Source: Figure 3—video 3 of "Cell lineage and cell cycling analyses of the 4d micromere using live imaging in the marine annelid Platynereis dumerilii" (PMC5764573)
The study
The authors follow descendants of one embryonic cell, the 4d micromere, at single-cell resolution in live embryos and larvae of a marine worm, using confocal time-lapse and a cell cycle reporter.

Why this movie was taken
It tracks the putative primordial germ cells (pPGCs), small cells descended from 4d, in one otherwise normal embryo (Sample A). mRNAs were injected into the D quadrant at the four-cell stage, so the rest of the embryo is unlabelled and dark. They encode HistoneH2A-mCherry (nuclei), mVenus-Cdt1(aa1-147) (nuclear, level varies with cell cycle phase) and EGFP-caax (cell membranes). All signals are shown together in grey. Pink balls are software spots marking pPGC nuclei, not fluorescence. Single panel: projection of the full confocal stack, turned in Imaris to a posterior view, dorsal up. Imaging began at 8 h after fertilization, one stack every 10 min for about 12 h, warmer than the usual 18°C. The clock shows elapsed h:min:s. Scale bar 20 µm.

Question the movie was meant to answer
What do the marked cells do over this period, and where are they relative to one another and to the embryo?

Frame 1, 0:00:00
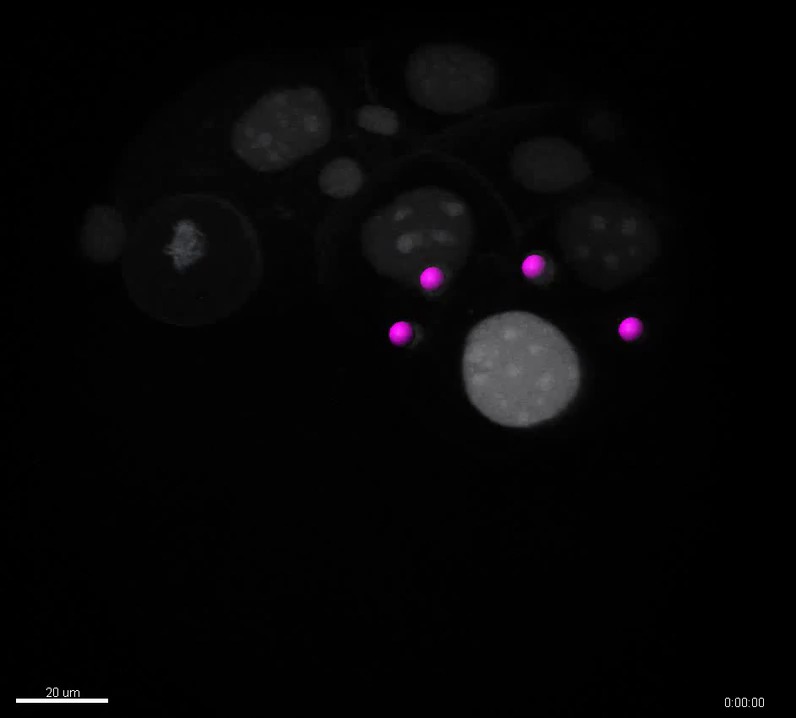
The D quadrant of this spiralian embryo builds much of the worm's trunk: its 2d lineage makes trunk ectoderm, and 4d makes trunk mesoderm plus the putative germ cells. Other work shows that 4d splits into left and right mesoteloblasts, each of which buds off two small cells at about 6.5 and 7.5 h [PMC3348064]. These four become the pPGCs, while their large sisters go on to make the mesodermal bands. The movie tests whether these small cells keep dividing or rest, and where they end up as the embryo rearranges around them.

At 8 h, all four expected pPGCs have already been born. They lie in two separated pairs, one on each side of the midline, as their left and right origins predict. Their tiny, faint nuclei are dwarfed by those of neighbouring blastomeres, the mark of unequal division. The large spotted nuclei next to each pair are the left and right mesoteloblasts, and the brightest nucleus, about 25 µm wide, is the yolky macromere 4D, as the authors' labelled version of this recording shows. Around them, the other D-quadrant cells, likely 2d descendants, are actively cycling: one on the flank has rounded up with condensed chromosomes, in mitosis. The pPGC nuclei show no condensed chromosomes, but with all reporters merged, their cell cycle phase cannot be read from brightness.

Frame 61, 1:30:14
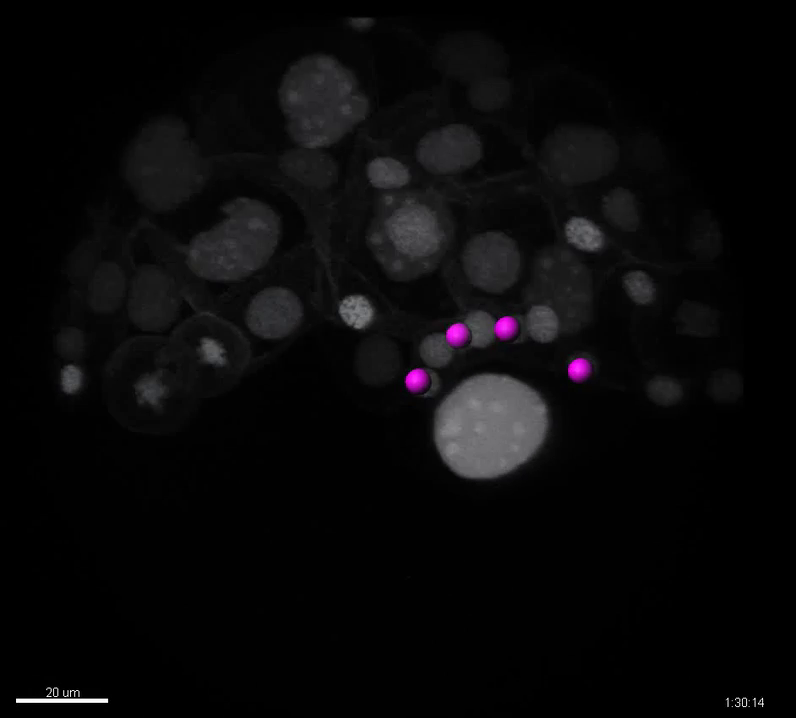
All four pPGCs sit out a round of rapid cleavage: none divides in 90 minutes, while their neighbours divide repeatedly. The two mesoteloblast nuclei beside them disappear and re-form more than once, suggesting mitoses roughly half an hour apart. Small round nuclei appear between and beside the pPGCs, the first by about 10–25 minutes and more by 1:00. The authors' tracing of this embryo assigns those on the left to the left mesoteloblast, so it is still budding off small daughters after making its pPGCs; the matching nuclei on the right are probably the same. The 4D nucleus stays intact, so 4D has not divided.

The left and right pPGCs also converge on the midline. In this projection the inner two close from about 22 to 11 µm and the outer two from about 50 to 35 µm, most of the outer change coming in the first 15 minutes. With no sign of protrusions, passive displacement by dividing mesoteloblasts and spreading 2d-lineage ectoderm is a plausible cause, but active migration cannot be excluded. Dorsally and laterally, nuclei have become smaller and more numerous, and two adjoining cells are in mitosis.

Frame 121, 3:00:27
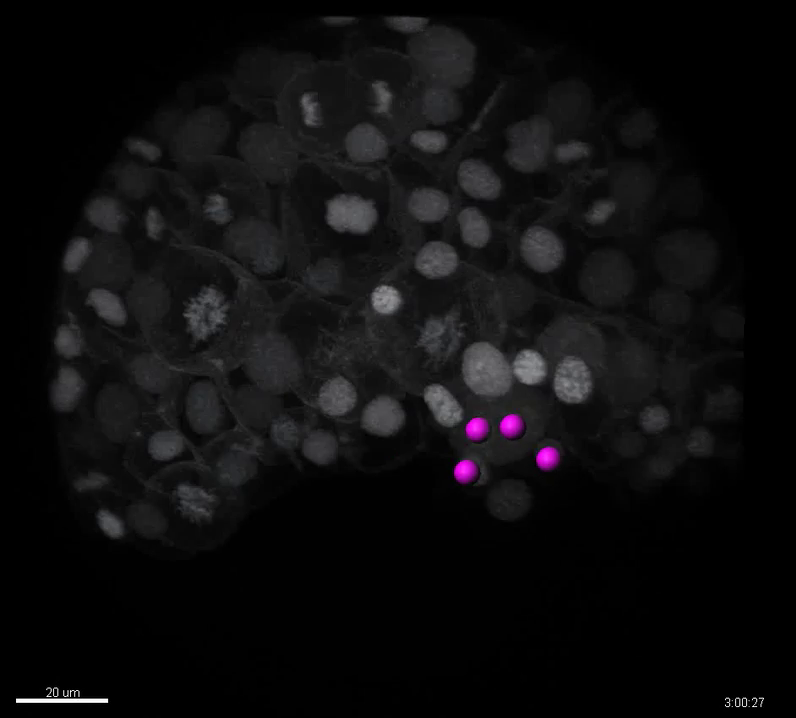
The 4D macromere, quiet until now, goes through mitosis and probably divides unequally. Its bright nucleus breaks down by 2:00, releasing reporter into a bulging cytoplasm around condensed chromosomes, and a dimmer, lobed nuclear mass re-forms by about 2:20. By 2:50 a small round nucleus, about 10 µm wide, has separated from it into the yolky region ventral to the pPGCs, while the larger part, about 18 µm wide, fades beneath them. The new cell boundary is not visible here, but a similar small nucleus appears at the yolk edge after 4D's mitosis in two sibling embryos. The reporter's release and probable Cdt1 degradation could explain the dimming.

The four pPGCs still do not divide, suggesting a sustained arrest or a very long cycle, since even their slow neighbour has now entered mitosis. They also cluster: the outer two close from about 35 to 18 µm, mostly in two steps (2:00–2:15 and 2:46–3:00), and the inner two from 11 to 8 µm. The first step coincides with 4D's mitosis directly beneath them, so its change of shape may help draw them together. The group shifts about 20 µm ventrally from 1:45 onward.

Meanwhile, the dividing dorsal and lateral cells become smaller and more numerous, and their sheet advances ventrally over the dark, yolky region, most clearly on one flank. This looks like epiboly, which probably carries the pPGCs along, though active migration remains possible.

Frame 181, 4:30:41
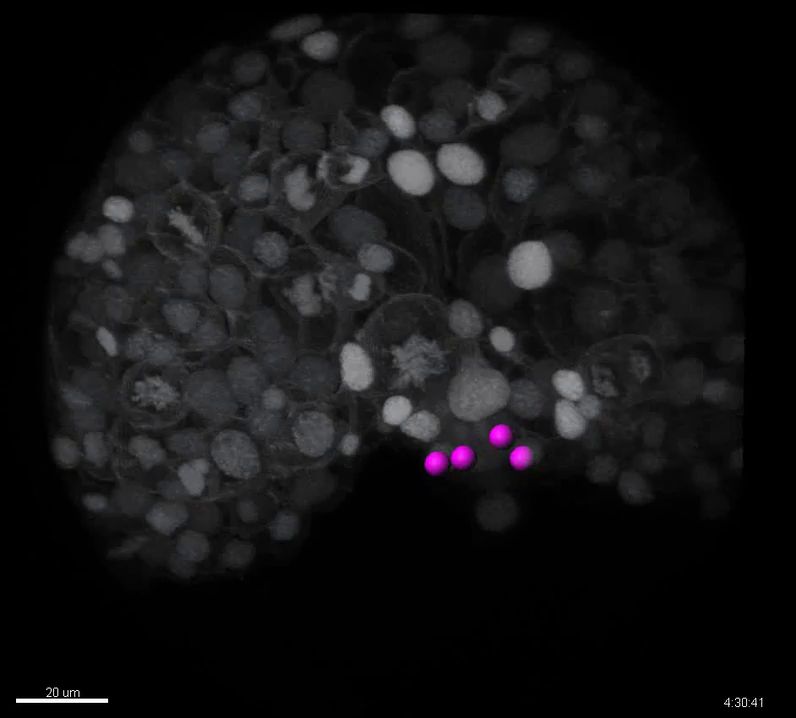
The four pPGCs have stopped converging but stay clustered, and still none divides, now for four and a half hours. Their outer span holds at about 16–18 µm, while the two pPGCs on each side draw closer, from about 9–10 to about 6 µm, turning the square group into a shallow arc. This looks like packing in place, perhaps by adhesion or by pressure from neighbours; the movie cannot separate these.

Division continues around them, so the arrest is not embryo-wide. A large dorsolateral cell rounds into metaphase at 3:31, and one in nearly the same place does so at 4:16, probably the same cell on a roughly 45-minute cycle. At 4:30 large cells on both sides of the cluster are in mitosis. Several dorsal nuclei near the midline instead stay intact and brighten, consistent with slower cycling and Cdt1 accumulation in G1, though the merged signals cannot prove it. On one flank, cells become smaller and more numerous and edge ventrally, so probable epiboly continues, more slowly.

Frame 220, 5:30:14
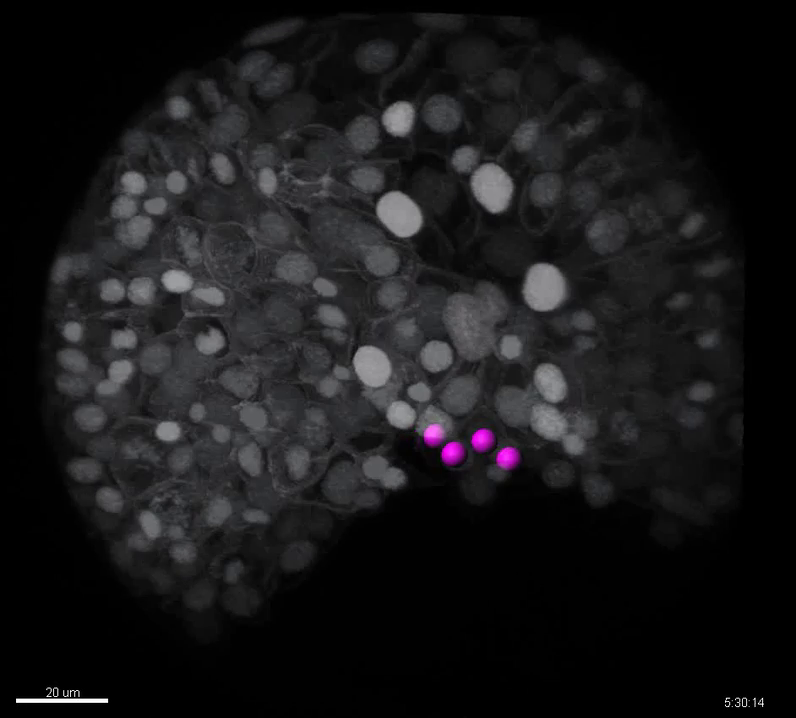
The four pPGCs still do not divide after five and a half hours, but they rearrange within their cluster. Until about 5:19 they keep the shallow arc. By 5:30 they form a staggered row: the inner gap shrinks from about 10 to 7 µm while the outer span stays near 17 µm. One outer cell shifts dorsally during the same step in which the large nucleus above the cluster moves farthest; over the hour that nucleus travels about 15 µm dorsally. It lay dorsal to the pPGCs before 4D entered mitosis, so it is not a 4D daughter. The pPGCs are therefore probably being repacked as surrounding tissue shifts, though active movement is not ruled out.

The large metaphase cell dorsal to the cluster, which the authors' tracing of this embryo places at the left mesoteloblast, has finished mitosis by 4:50, apparently leaving a large dim nucleus and a small one nearer the pPGCs. That fits continued unequal budding, long after its pPGCs were made. More small nuclei lie there by 5:30.

Flank cells keep dividing and shrinking, and their margin advances roughly 10 µm ventrally, supporting continued epiboly. The bright dorsal nuclei remain intact, consistent with slow cycling.

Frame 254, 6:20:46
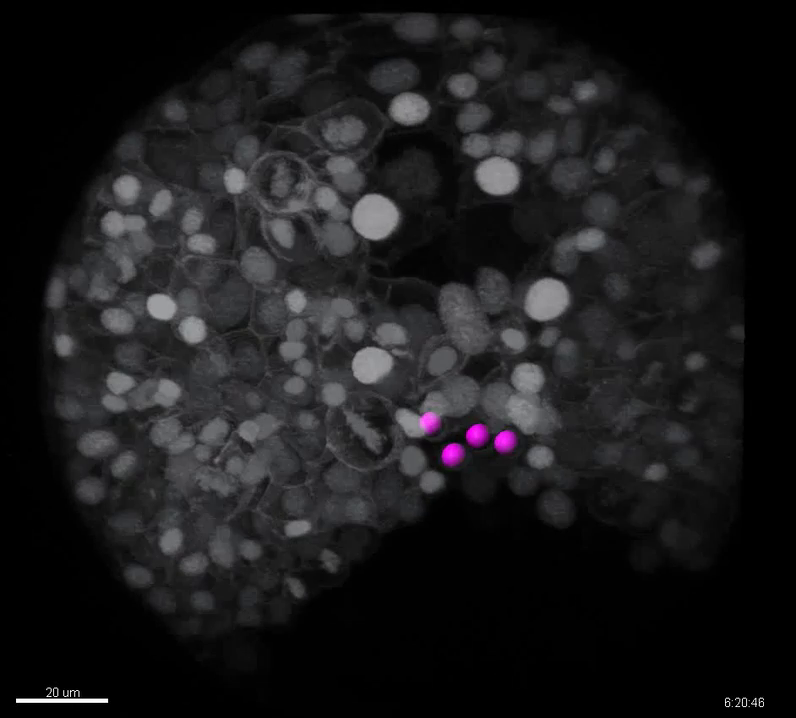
The pPGCs still do not divide after more than six hours. They also stop following the spreading sheet: the cluster shifts about 2 µm dorsally while cell margins flanking it advance roughly 5–10 µm ventrally. That weakens the idea that epiboly keeps carrying them over the surface. A lateral view of the same recording gives a reason: the pPGCs are sinking inward, from about 4–12 µm behind the posterior outline of the labelled tissue at 4:30 to about 14–22 µm now, a change this posterior projection hides. The outer span stays near 17 µm, but on one side the outer pPGC moves dorsally, opening its pair from about 6 to 9 µm. Neighbouring cells are dividing there, so local repacking is plausible.

Division continues next to them. One lateral cell finishes mitosis by about 6:04, and at 6:20 a large rounded cell beside the cluster is in metaphase. It carries no mark in the authors' tracing of the left 4d lineage, so it is more likely surface ectoderm than a mesoteloblast. The bright dorsal nuclei stay intact.

The lobed nucleus above the pPGCs resolves into an oval and a round nucleus by 6:11, with no condensed chromosomes, so it was two overlapping nuclei rather than one.

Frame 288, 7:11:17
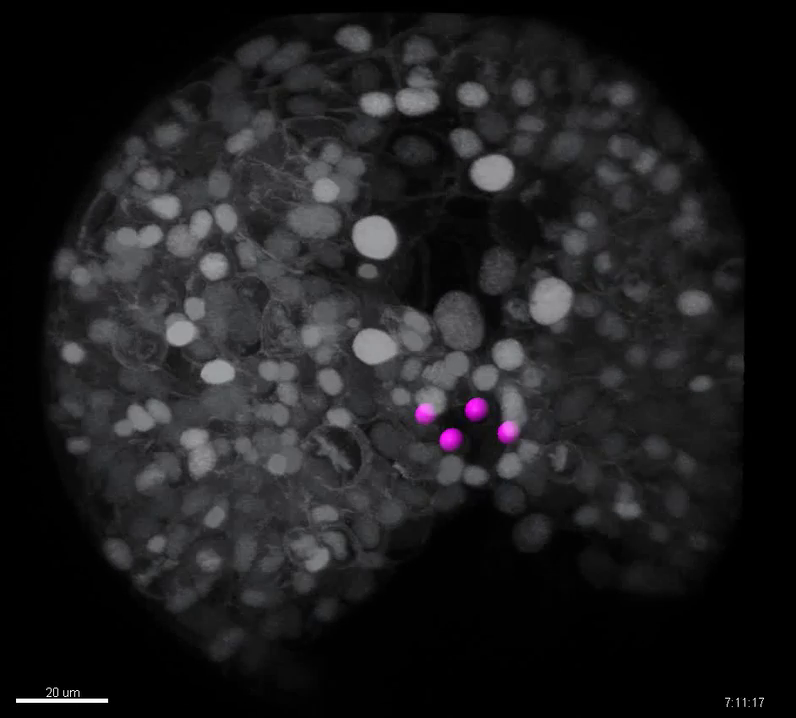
The four pPGCs remain undivided past seven hours, while the 4d-lineage cells touching them divide on both sides. A cell just dorsal to the cluster has condensed chromosomes at about 6:30–6:37; by 6:46 that mitotic figure is gone, and small nuclei crowd the spot. A second granular, probably mitotic figure appears on the other side at 6:40–6:46. The authors' tracing of this embryo assigns the first to the left mesoteloblast's lineage and a cell at the second position to the right one's, and shows each replaced by two nuclei. The traced left mesoteloblast itself lies farther dorsolaterally, so these are probably its smaller daughters and their right-hand counterparts dividing almost in step. The resting pPGCs thus differ from close relatives beside them.

The pPGCs are jostled rather than dispersed. One pair opens from about 6 to 10 µm by 6:46, closes to 4–5 µm at 7:02 and reopens to about 9 µm, while the outer span stays near 17–19 µm until 7:02, dips briefly, then recovers. Such reversals favour pushing by dividing neighbours over directed migration. The cluster ends about 3 µm more dorsal, and small nuclei now lie ventral to it across the midline, so surrounding tissue is probably closing beneath it. The bright dorsal nuclei still do not divide.

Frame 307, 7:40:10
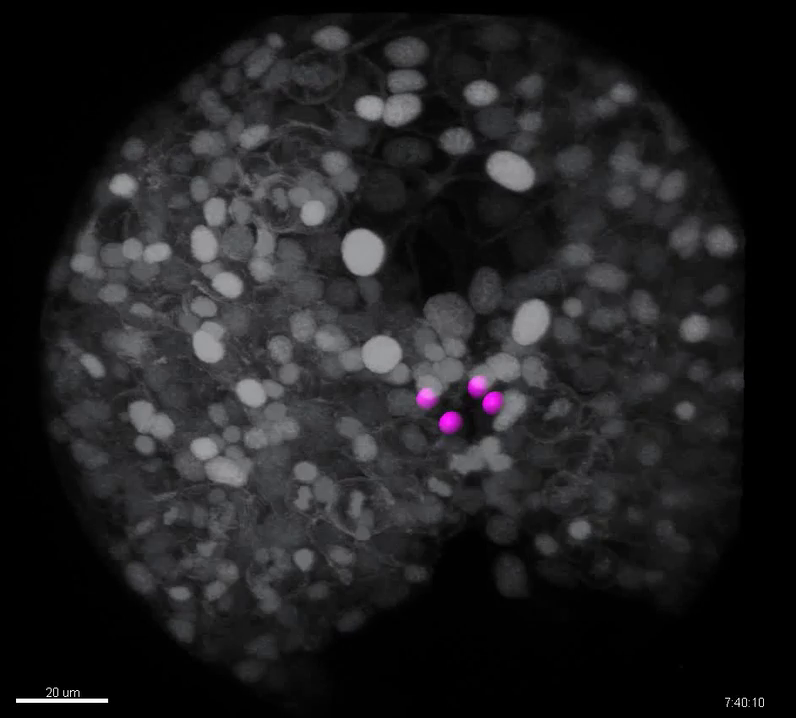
The four pPGCs remain undivided at 7:40, while division continues on both flanks. The metaphase cell lateral to the cluster at 7:11 is no longer in metaphase there by 7:20. A rounded cell nearer the pPGCs has condensed chromosomes at 7:31, and one on the opposite side does so by 7:40. The 7:31 cell is not part of the traced left 4d lineage, so it is probably ectoderm; the other cannot be assigned.

The cluster tightens on one side: after about 7:25 the outer pPGC moves toward its partner, closing that pair from about 9 to 5 µm and the outer span from 19 to 14 µm. The other pair barely changes. All four also shift about 4–5 µm dorsally, as do the small nuclei just beneath them, while large bright nuclei flanking the midline dorsally move about 2–5 µm ventrally, still intact. Opposite movements rule out simple whole-embryo drift. A lateral view of the same recording places the pPGCs about 19–28 µm behind the posterior outline, deeper than half an hour earlier, so they are probably being packed into deeper tissue as the surface closes over them.

Ventrally, the flanks draw closer over the dark yolky region, consistent with continuing epiboly.

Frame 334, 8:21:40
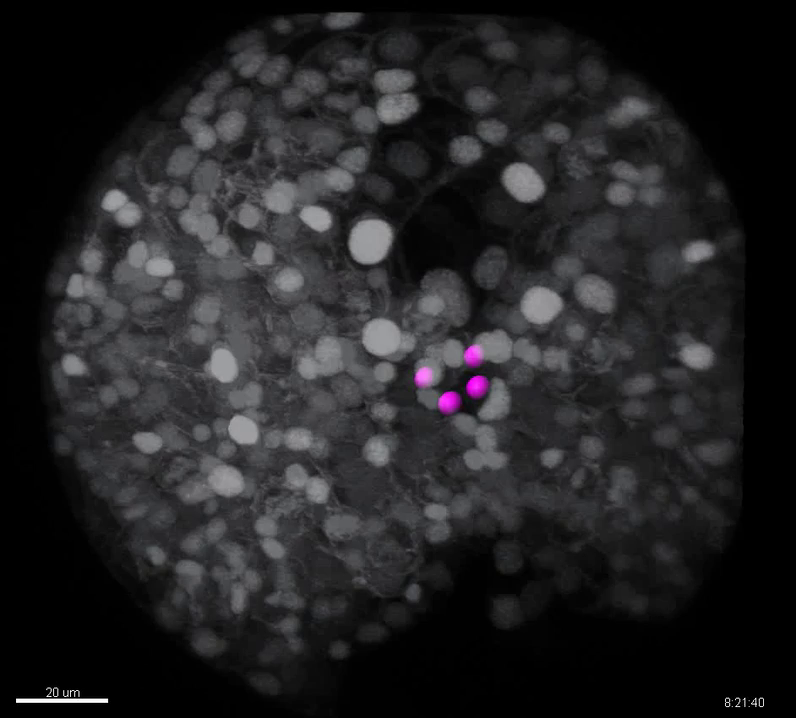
The four pPGCs remain undivided at 8:21 and are packed more tightly from side to side, probably by surrounding tissue rather than by their own migration. Their outer span first widens from about 14 to 18 µm by 7:54, when a large cell beside the cluster has condensed chromosomes, then narrows to about 12 µm, forming a compact diamond. A dividing neighbour could cause the brief widening, but the link is only one of timing.

The pPGCs also shift about 3–6 µm dorsally, mostly after 8:12. The two dim nuclei above the cluster and the nearest bright nuclei end about 4 µm more dorsal as well, so the opposite movement of those bright nuclei before 7:40 was not sustained. Meanwhile, ventral midline nuclei move about 7 µm ventrally, consistent with the sheet spreading past a cluster that no longer travels with it.

Dorsolaterally, several cells are in mitosis at 7:54. A large, dim-nucleated cell near the midline follows at 8:12, and smaller nuclei lie there by 8:21. Its large bright neighbours remain intact.

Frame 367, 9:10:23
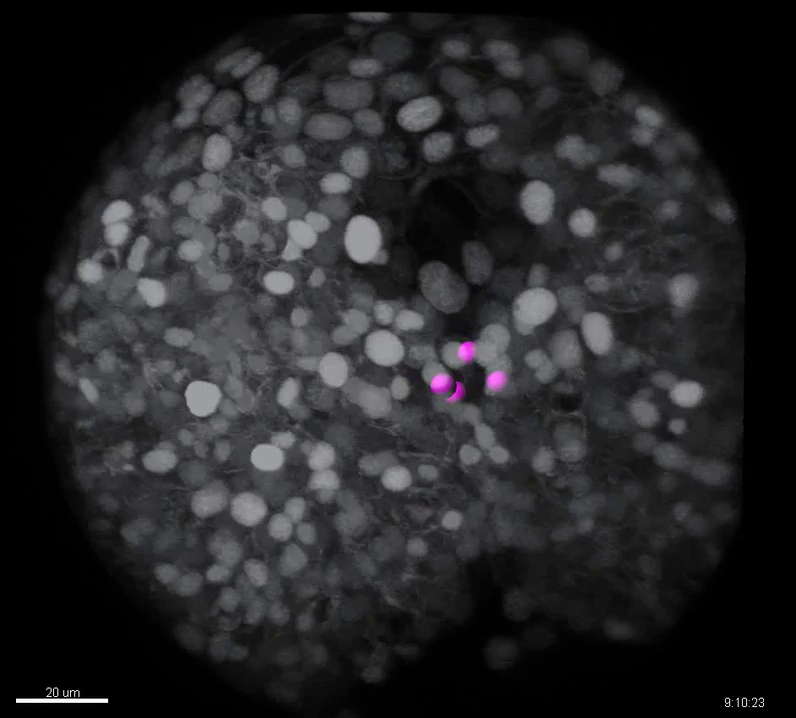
The four pPGCs remain undivided past nine hours, but their compact diamond is rearranged late in this interval. They hardly move relative to one another until 8:54. By 9:01 one pPGC has shifted about 4 µm laterally, widening the outer span from about 12 to 15 µm. By 9:10 the outer cell on the opposite side has moved about 4 µm medially, bringing the span back near 12 µm. One pair thus closes from about 8 to 4 µm and now overlaps in this projection, while the other opens to about 9 µm. Jostling by neighbours remains plausible, but no particular division can be tied to it.

The cluster and the small nuclei just beneath it barely shift along the dorsoventral axis, whereas bright nuclei on one flank travel roughly 6–9 µm ventrally and the ventral yolky gap narrows. This supports flank tissue spreading past a cluster held near the midline. One lateral nucleus stretches and then rounds up without dividing, perhaps squeezed by its neighbours.

The large dorsal nuclei stay intact, as do the two dim midline nuclei above the cluster.

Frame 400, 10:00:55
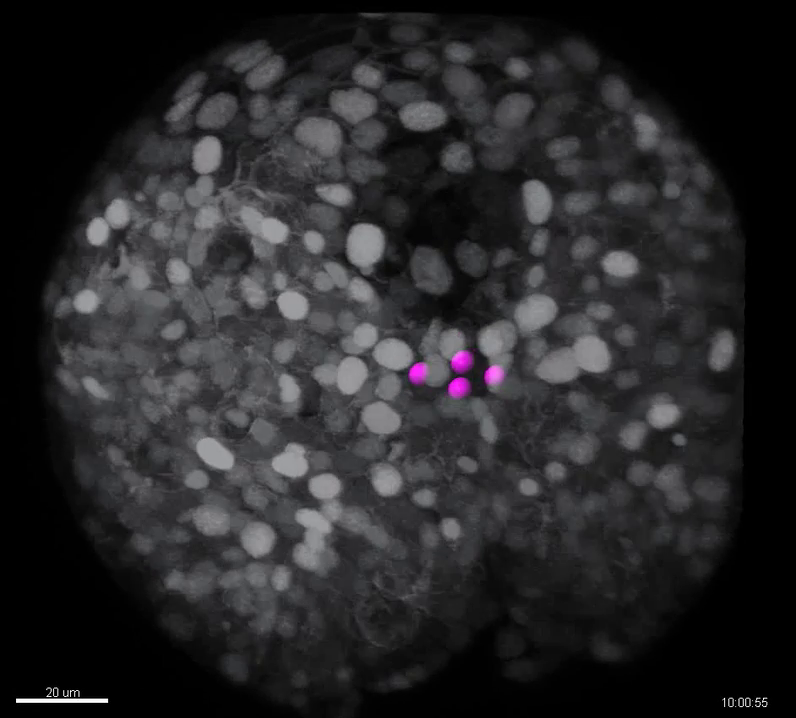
The four pPGCs remain undivided at ten hours, but the side of the cluster that had closed up by 9:10 opens again. Its outer pPGC wavers until about 9:42, then moves roughly 5 µm laterally, so the overlapping pair separates from about 4 to 9 µm and the outer span grows from 12 to 16 µm. The two central pPGCs close from about 9 to 6 µm and now lie one above the other at the midline.

The departing pPGC appears to slip past a dim unmarked nucleus that hardly moves. That suggests neighbour exchange rather than transport of a rigid clump, though depth is hidden, and jostling or short-range motility could each produce it.

The cluster's dorsoventral position holds, while one bright flank nucleus elongates and travels about 12 µm ventrally and the yolky gap narrows, supporting continued spreading past the pPGCs. Ventral to them, rounded, membrane-outlined cells lacking bright nuclei appear from about 9:42, probably in mitosis. The large dorsal nuclei stay intact.

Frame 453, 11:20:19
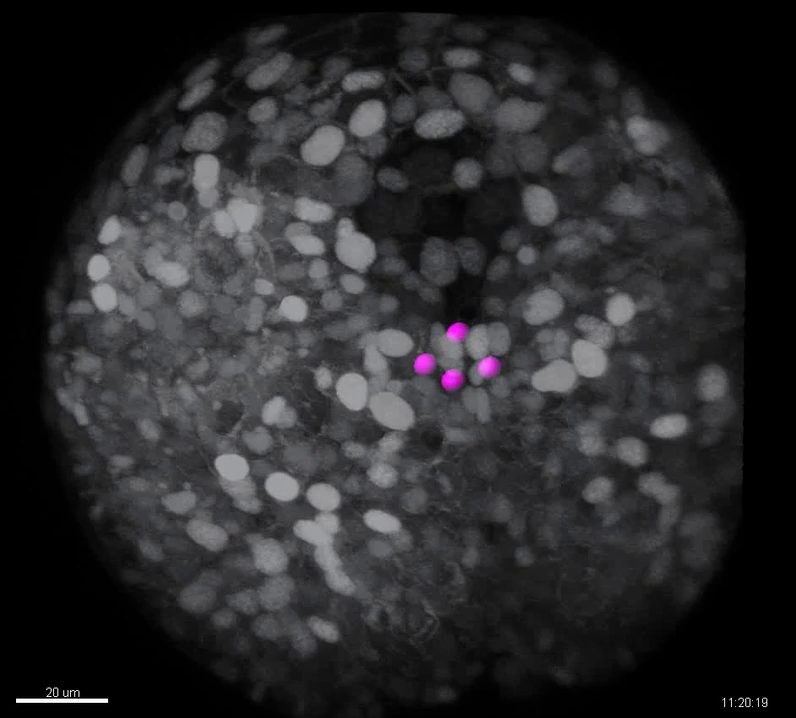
The four pPGCs remain undivided past eleven hours, but one of them shifts dorsally within the midline group. It was directly above its central partner and moves about 6 µm dorsally, while the other three shift only about 2 µm. The gap between the two central cells opens from about 6 to 9 µm, mostly between 10:13 and 10:40, holds, then reaches about 10–11 µm after 11:05. The outer span narrows unevenly from about 16 to 14 µm, so the cluster becomes a dorsoventrally elongated diamond.

The dim nuclei beside the shifting pPGC hardly move, which argues against rigid transport and supports exchange of neighbours. Squeezing from the flanks would fit, but short-range motility cannot be excluded.

Division probably continues nearby: a rounded, membrane-outlined cell without a bright nucleus appears lateral to the cluster at 10:53 and is gone by 11:05. Bright flank nuclei advance about 3–6 µm ventrally or medially, and the ventral yolky cleft becomes less distinct, consistent with the flanks closing over it. The two dim nuclei above the cluster stay intact.

